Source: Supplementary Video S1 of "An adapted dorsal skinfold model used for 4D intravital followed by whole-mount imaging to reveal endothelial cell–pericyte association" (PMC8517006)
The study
The authors describe a lightweight window chamber fitted to a skin fold on the back of living mice. A tumour fragment is implanted in the window, and its blood vessels are imaged in the anaesthetised animal; the same tissue can later be stained whole.

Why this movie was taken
It is an example of continuous imaging of individual vascular cells. It shows a B16BL6 melanoma in a transgenic mouse whose endothelial cells, the cells lining blood vessels, carry green fluorescence (eNOStag-GFP). Only green is visible here; no pericyte or blood-flow marker is seen. It is a single panel. The paper says the field includes endothelial tip cells, the leading cells of vessel sprouts, and an already established vessel. The recording is described as a continuous 8 h time-lapse; the file has 30 frames, with no printed clock or scale bar, and the frame interval and scale are not stated.

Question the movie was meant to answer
How do endothelial tip cells and the vessels around them behave over several hours in a living tumour?

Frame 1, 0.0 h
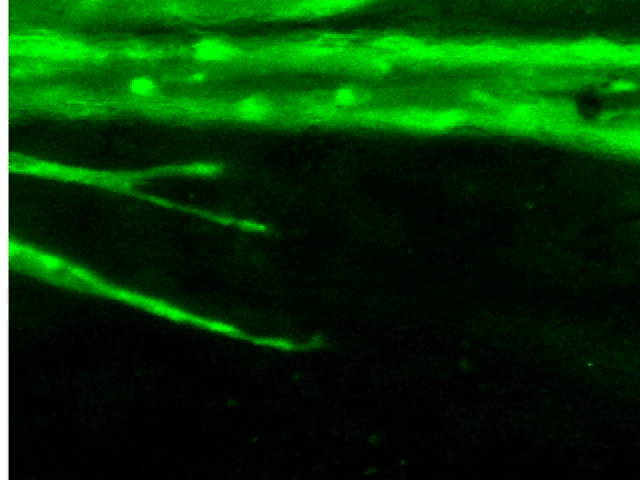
Blood vessels are trying to grow into a melanoma, and only their endothelial lining is labelled, so the tumour cells, pericytes and matrix between the vessels are present but dark. In other sprouting vessels, hypoxic tissue releases VEGF. A selected tip cell then extends filopodia and crawls up the gradient, while Dll4–Notch signalling holds its neighbours back as stalk cells that elongate, divide and later form a lumen. Sprouts that meet can fuse into a perfusable loop, and those that fail can retract. The recording asks which of these behaviours occur over hours in a living tumour, and whether the neighbouring established vessel takes part.

At the start, the two levels of the network are distinct. A broad vessel has a continuous endothelial wall, with brighter rounded spots that are probably thick cell bodies or eNOS-GFP-rich perinuclear regions, though labelled cells lying on the wall are possible. Beside it, one slender sprout forks into two processes and a second runs unbranched, all pointing the same way into endothelium-free tissue, which suggests a shared cue or matrix track. Their ends look blind, with a faint extension at the unbranched tip, though a process could continue out of focus. Growth, lumens and flow cannot be judged from one frame.

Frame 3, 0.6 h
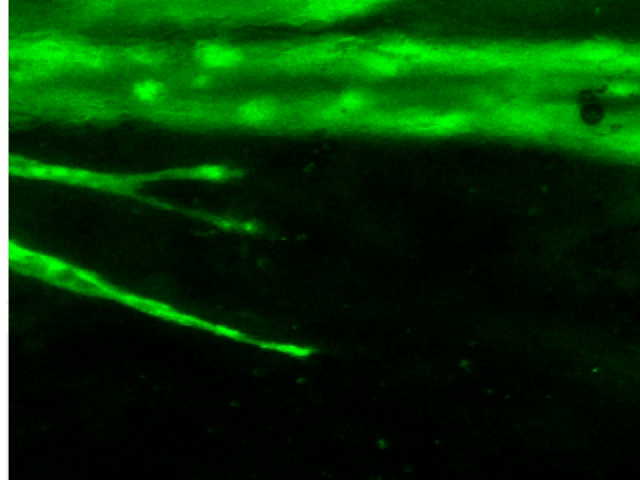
The tip cells are already behaving independently, even though they share the same tissue. On the forked sprout, the upper process pushes a faint, narrow protrusion ahead of its bright cell body, progressively over both steps. Its sister draws back slightly and its bright end becomes beaded, mostly in the second step. Opposite responses on one stalk argue against tissue drift alone, although a slight focus change could hide a thin end. The unbranched tip loses its upturned extension while bright cytoplasm fills a straighter end, so it seems to reorient more than lengthen. In other sprouts, actin-driven protrusions probe the matrix this way, and those that adhere poorly are withdrawn.

Behind that tip, the stalk now shows two bright edges around a darker core, either an early lumen or two cells side by side. The established vessel puts out no sprout, and its bright spots hold their spacing, so they belong to the wall or are attached to it, not carried by flow.

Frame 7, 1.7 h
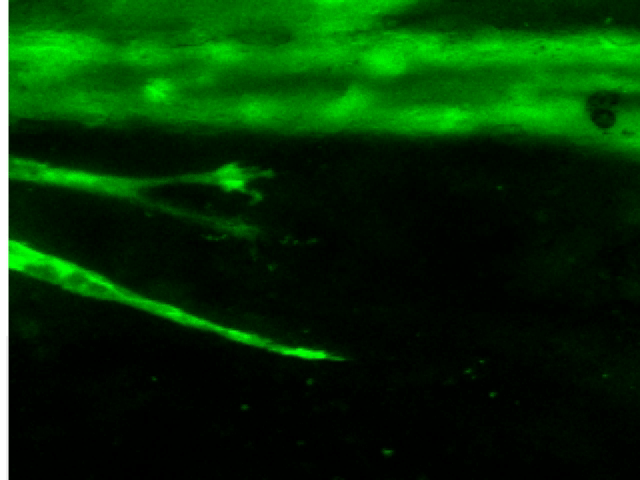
The forked sprout's upper tip cell goes through a cycle of probing, while its sister first withdraws a little and then becomes harder to follow. The upper cell sends out a hooked protrusion by 1.1 h, shortens into a broad fan by 1.4 h, then throws out several finger-like processes, one bending toward its sister. In other sprouts, such turnover reflects actin-driven sampling of matrix and VEGF; contact between sisters would be a possible outcome, but none is visible. The sister's end keeps drawing back against fine specks fixed in the tissue, so by 1.4 h, while still sharp, it has lost about a seventh of the length it had at the start. That is a real, partial retraction, as reported for other tip cells in this mouse line (PMC6018425). Its fading at 1.7 h is different: the vessel wall softens and the specks sharpen together, so focus explains much of it.

The unbranched tip cell advances beyond the tissue drift, mostly in the last step, as a thin tapered point along its existing axis. This is more persistent than the upper cell's probing. Behind it, the stalk shows separate dark pockets divided by bright bridges: perhaps lumen segments, perhaps GFP-poor nuclei. The established vessel still puts out no sprout.

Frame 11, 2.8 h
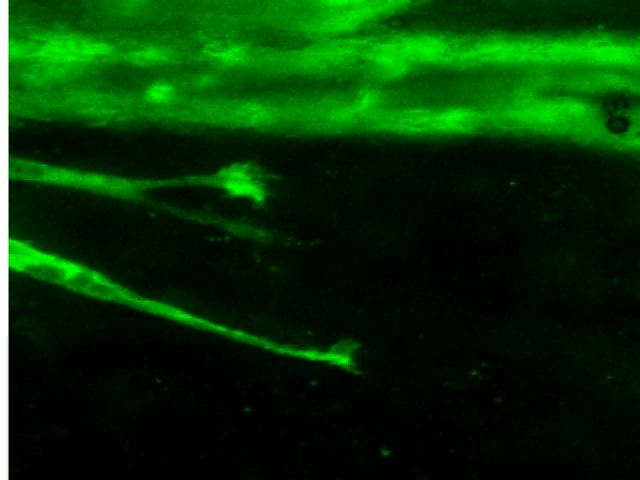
The two leading tip cells now diverge: one spreads in place while the other moves its body forward before it spreads. The forked sprout's upper cell draws in its two long fingers, thickens the one bent toward its sister into a blunt lobe by 2.5 h, and ends as a broad fan edged with short spikes. Its footprint grows by about two fifths but its body gains almost nothing beyond tissue drift, so protrusion is not being converted into traction, perhaps because adhesions are weak or cues conflict.

The unbranched tip cell follows through on its tapered point. By 2.5 h its bright body has moved up behind the point by nearly one stalk width, so that protrusion probably held and carried load. The front becomes blunt and frayed and then, in the last step, stops gaining ground and puts out a faint, broad lobe on one side and a thin process on the other. This is probably Rac-driven lamellar spreading, as in other migrating endothelial cells, and may precede a turn or branch.

The dim sister is slightly clearer as the vessel wall sharpens, with no further shortening, which favours focus change for its fading. The stalk's dark pockets persist without visibly joining, so their identity remains open. The established vessel remains unsprouted.

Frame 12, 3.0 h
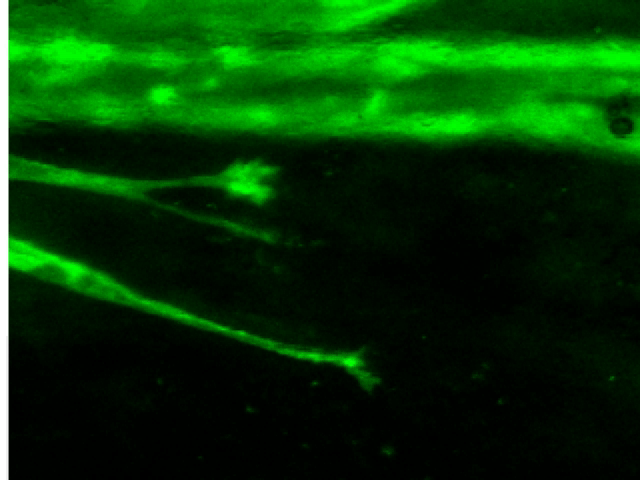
The unbranched tip cell now shifts its effort to one of its two competing protrusions. The thin process it had just put out becomes a thicker, brighter arm with a small forked end, angled away from the established vessel, while the broad lobe on the opposite side shrinks to short spikes. The arm's gain exceeds the slight drift shared by the vessel wall, so the cell could be starting a turn; an arm seen in only this one step could equally be a passing probe. Probably one protrusion gained adhesion and drew in labelled membrane while the other lost actin support; whether VEGF or a matrix track biased this cannot be seen.

The forked sprout's upper cell merges its fine spikes into blunt lobes but gains no clear ground beyond drift, so it is still sampling. Its sister reappears as a thin, continuous process of similar length as the wall's bright spots also sharpen, further favouring focus change as the reason it had dimmed. The established vessel only shifts with the tissue and sends out no sprout.

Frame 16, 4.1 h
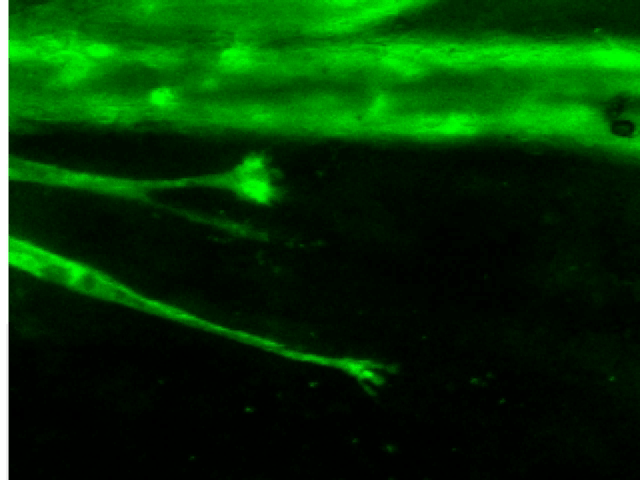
The unbranched tip cell does not commit to a turn: it returns to sampling several directions. By 3.3 h the angled arm has broken up into short fingers. From 3.9 h a new process extends forward, close to the stalk's original axis, while others still point away from the established vessel. The old arm probably failed to form lasting adhesions, leaving several actin-based protrusions competing.

The forked sprout's upper cell spreads sideways. Its lobes sort into two blunt arms across the sprout axis by 3.6 h, and its bright cytoplasm gathers toward a front that barely advances. Opposing arms may pull against each other, or matrix ahead may resist entry; neither is visible.

The sister fades most at 3.9 h as the wall softens, then partly returns at similar length. Focus explains much of this, but thinning remains possible. The unbranched sprout's stalk keeps separate, rounded dark pockets, with no sign of a continuous lumen, but the bright bridge between them creeps slightly tipward through the tissue, so stalk cells may be moving up behind the tip. The established vessel still sends out no sprout.

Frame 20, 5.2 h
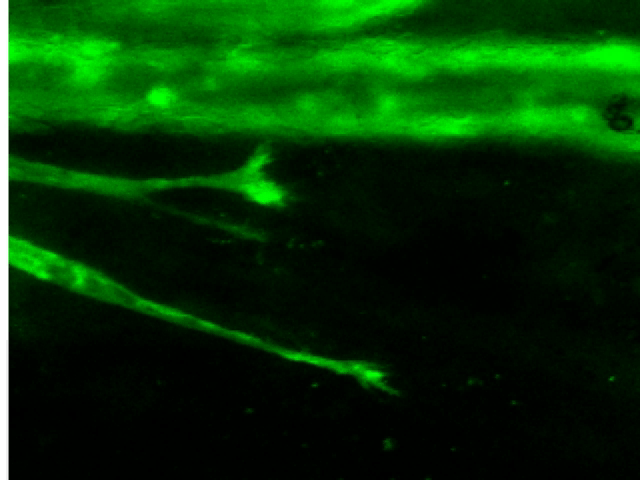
The forked sprout's upper tip cell now polarizes into two unequal arms. The notch between them deepens mostly by 4.7 h, and the fork then persists. One arm narrows into a frayed process reaching toward the established vessel. The other stays blunt, holds most of the bright cytoplasm and edges forward slightly beyond tissue drift. The forward arm probably has the firmer adhesions while the other explores. A dark gap still separates the exploring arm from the vessel wall, which sends nothing to meet it, so this is not yet a connection.

The unbranched tip cell gathers its fingers into a compact end by 4.7 h, then by 5.2 h extends a thin process forward and away from the vessel. The tip gains almost no ground, so it has probably reset its protrusions, not resumed migration.

The dim sister is thinner but keeps its length. In the unbranched stalk, the dark pocket nearer the tip looks longer, but bright bridges remain, so lumen joining is unproven.

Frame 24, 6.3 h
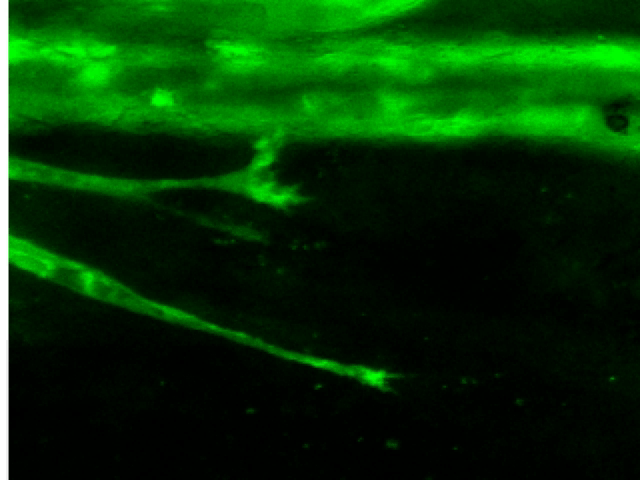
The forked sprout's upper tip cell now closes the visible gap to the established vessel, the first sign in this movie of a possible connection. Its exploring arm lengthens beyond tissue drift, mostly by 5.8 h, when its end broadens at the vessel margin and then stays there. Bright cytoplasm, earlier concentrated in the forward arm, is shared more evenly as the exploring arm thickens, so this is more than a passing filopodium. In other vessels, such contacts are stabilised by VE-cadherin junctions before lumens join. Here the arm could still pass over or under the wall, and no opening is visible; the vessel sends out no protrusion to meet it.

The forward arm also advances, becoming frayed and pointed, so the cell has not abandoned its original direction.

The unbranched tip cell swaps its outward process for short spikes and a thin forward one, with little net gain. Its stalk's pocket nearer the tip looks wider, but the bright bridge remains. The sister stays dim at similar length.

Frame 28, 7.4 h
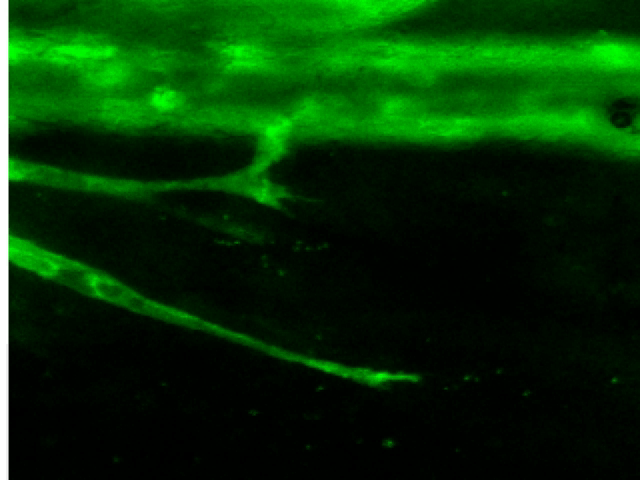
The forked sprout's upper tip cell now commits more of itself to the established vessel. Its exploring arm thickens, and by 7.2 h its bright end overlaps the wall; at 7.4 h a fainter streak beyond it points toward a patch of the wall that was already there, but whether this belongs to the arm cannot be told. The forward arm loses about half of its labelled bulk and is left with thin spikes, including one long one. Some of that material has probably shifted toward the better-anchored arm, although the arm's visible part brightens much less than the forward arm dims. This strengthens the case for lasting contact, but the overlap also fits an arm crawling over or under the vessel. No opening or junction can be seen.

The unbranched tip cell replaces its side spikes with one forward process, which thickens by 7.4 h and gains ground beyond drift. The process leaves the stalk's line at a slight angle and runs nearly parallel to the established vessel. In its stalk, the bright bridge has moved further tipward and becomes part of a closed ring around a dark oval, more like a GFP-poor nucleus or an isolated vacuole than joined lumen. The sister fades as the wall softens and nearby specks sharpen, so focus explains much of this fade.

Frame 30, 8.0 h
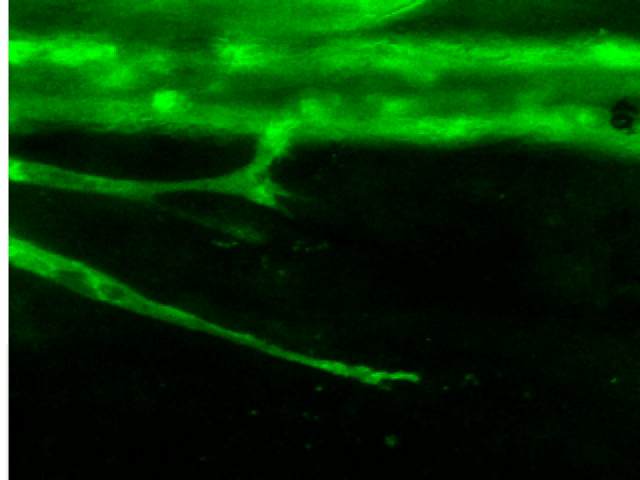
The forked sprout's upper tip cell holds its place on the established vessel, so the contact has lasted about two hours and now looks more like anchorage than a passing touch. The arm's end broadens with ragged edges at 7.7 h, then narrows again without leaving the wall, so it is probably still remodelling its adhesions. The patch beyond the arm looks like a separate spot of the wall. The forward arm's longest spike fades while shorter ones persist: this end still probes but does not advance.

The unbranched tip cell stalls, keeping its forward process and adding only small side projections. Its stalk keeps the ringed dark oval, with no joined lumen. The sister does not clearly shorten in these last steps, but it stays dim even as the wall sharpens again at 7.7 h, and its end lies behind where it began, so it has partly withdrawn and probably thinned or sunk out of the plane.

Over the recording, the tip cells alternate sampling with advance. The unbranched one gains more than two stalk widths through the tissue, and its stalk's contents move up behind it. The other spreads and probably attaches to the vessel, which never sprouts; a perfused connection remains unproven.

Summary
Endothelial tip cells lead sprouts into a melanoma by extending protrusions, keeping some and withdrawing others, while the stalk follows. In other tissues VEGF and Notch direct this process, but neither is visible here. The forked sprout's upper tip cell probed with several fingers by 1.7 h and spread into a fan by 2.8 h. It split into two arms by 5.2 h, and one reached the established vessel's margin at about 5.8–6.3 h. That arm thickened and was still there at 8.0 h, while the forward arm lost about half its labelled bulk.

The unbranched tip cell advanced as a tapered point at 1.7 h, moved its body up behind it by 2.5 h, splayed by 4.1 h, and ended with one forward process. Measured against specks fixed in the tissue, it gained more than two stalk widths, in bursts, and a bright bridge in its stalk moved tipward by about one. The sister process drew back by about a seventh of its length in the first 1.4 h while still sharp, then stayed short and dim. The established vessel never sprouted.

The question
The movie answers it partly. It shows clearly that neighbouring tip cells act independently: they cycle through probing, spreading and resetting, and advance intermittently (0.0, 1.7, 4.1 and 8.0 h). One advances, one partly withdraws and one reaches the established vessel, with visible overlap or contact lasting about two hours (5.8–6.3 to 8.0 h), while that vessel sends out no visible protrusion to meet it. That suggests an attachment made from the sprout's side. The movie does not show whether the cells formed junctions, joined lumens or carried blood, because an arm could lie over or under the wall and flow is unlabelled. In zebrafish brain capillaries lumens begin to form only about two hours after contact (PMC6242933), so the recording may simply end too early. Two sprouts in one field cannot establish typical behaviour, and speeds cannot be given without a scale.

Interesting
1. As the forked sprout's tip cell thickens its vessel-side arm, its forward arm loses about half its signal (6.3–7.4 h) and stays low. Contact may stabilise one arm and starve the other, although the visible part of the vessel-side arm gains much less than the forward arm loses. I am confident of the change but not the cause. VE-cadherin and F-actin reporters, a perfused dextran and later whole-mount staining would test it.

2. Fine puncta lie beside the dim sister and just beyond its farthest tip. They are visible by 0.6 h, stay fixed in the tissue to 8.0 h, and sharpen when the sister blurs, so they probably sit at another depth. Similar specks lie ahead of the unbranched tip, where no labelled sprout was seen to pass. They are therefore unlikely to be fragments shed in the retraction seen here. They could mark matrix, autofluorescent debris or an older vessel's remains; in this mouse line, destroyed tumour vessels leave GFP-positive granules (PMC6018425). My confidence in the identity is low. A matrix signal, TUNEL staining, spectral imaging and z-stacks would distinguish these.

3. In the unbranched stalk, a bright bridge and the dark pocket ahead of it move steadily tipward through the tissue, ending as a ringed oval at 8.0 h. The stalk's broad part extends slightly toward the tip while the thin part behind the tip narrows, so the stalk does not widen overall. Because this reporter labels Golgi and membrane (PMC6018425), a stalk cell moving forward with its unlabelled nucleus would explain it; a growing vacuole or lumen segment is possible. I am confident of the movement, less of the identity. An endothelial nuclear reporter, with dextran to detect connected lumen, would decide.

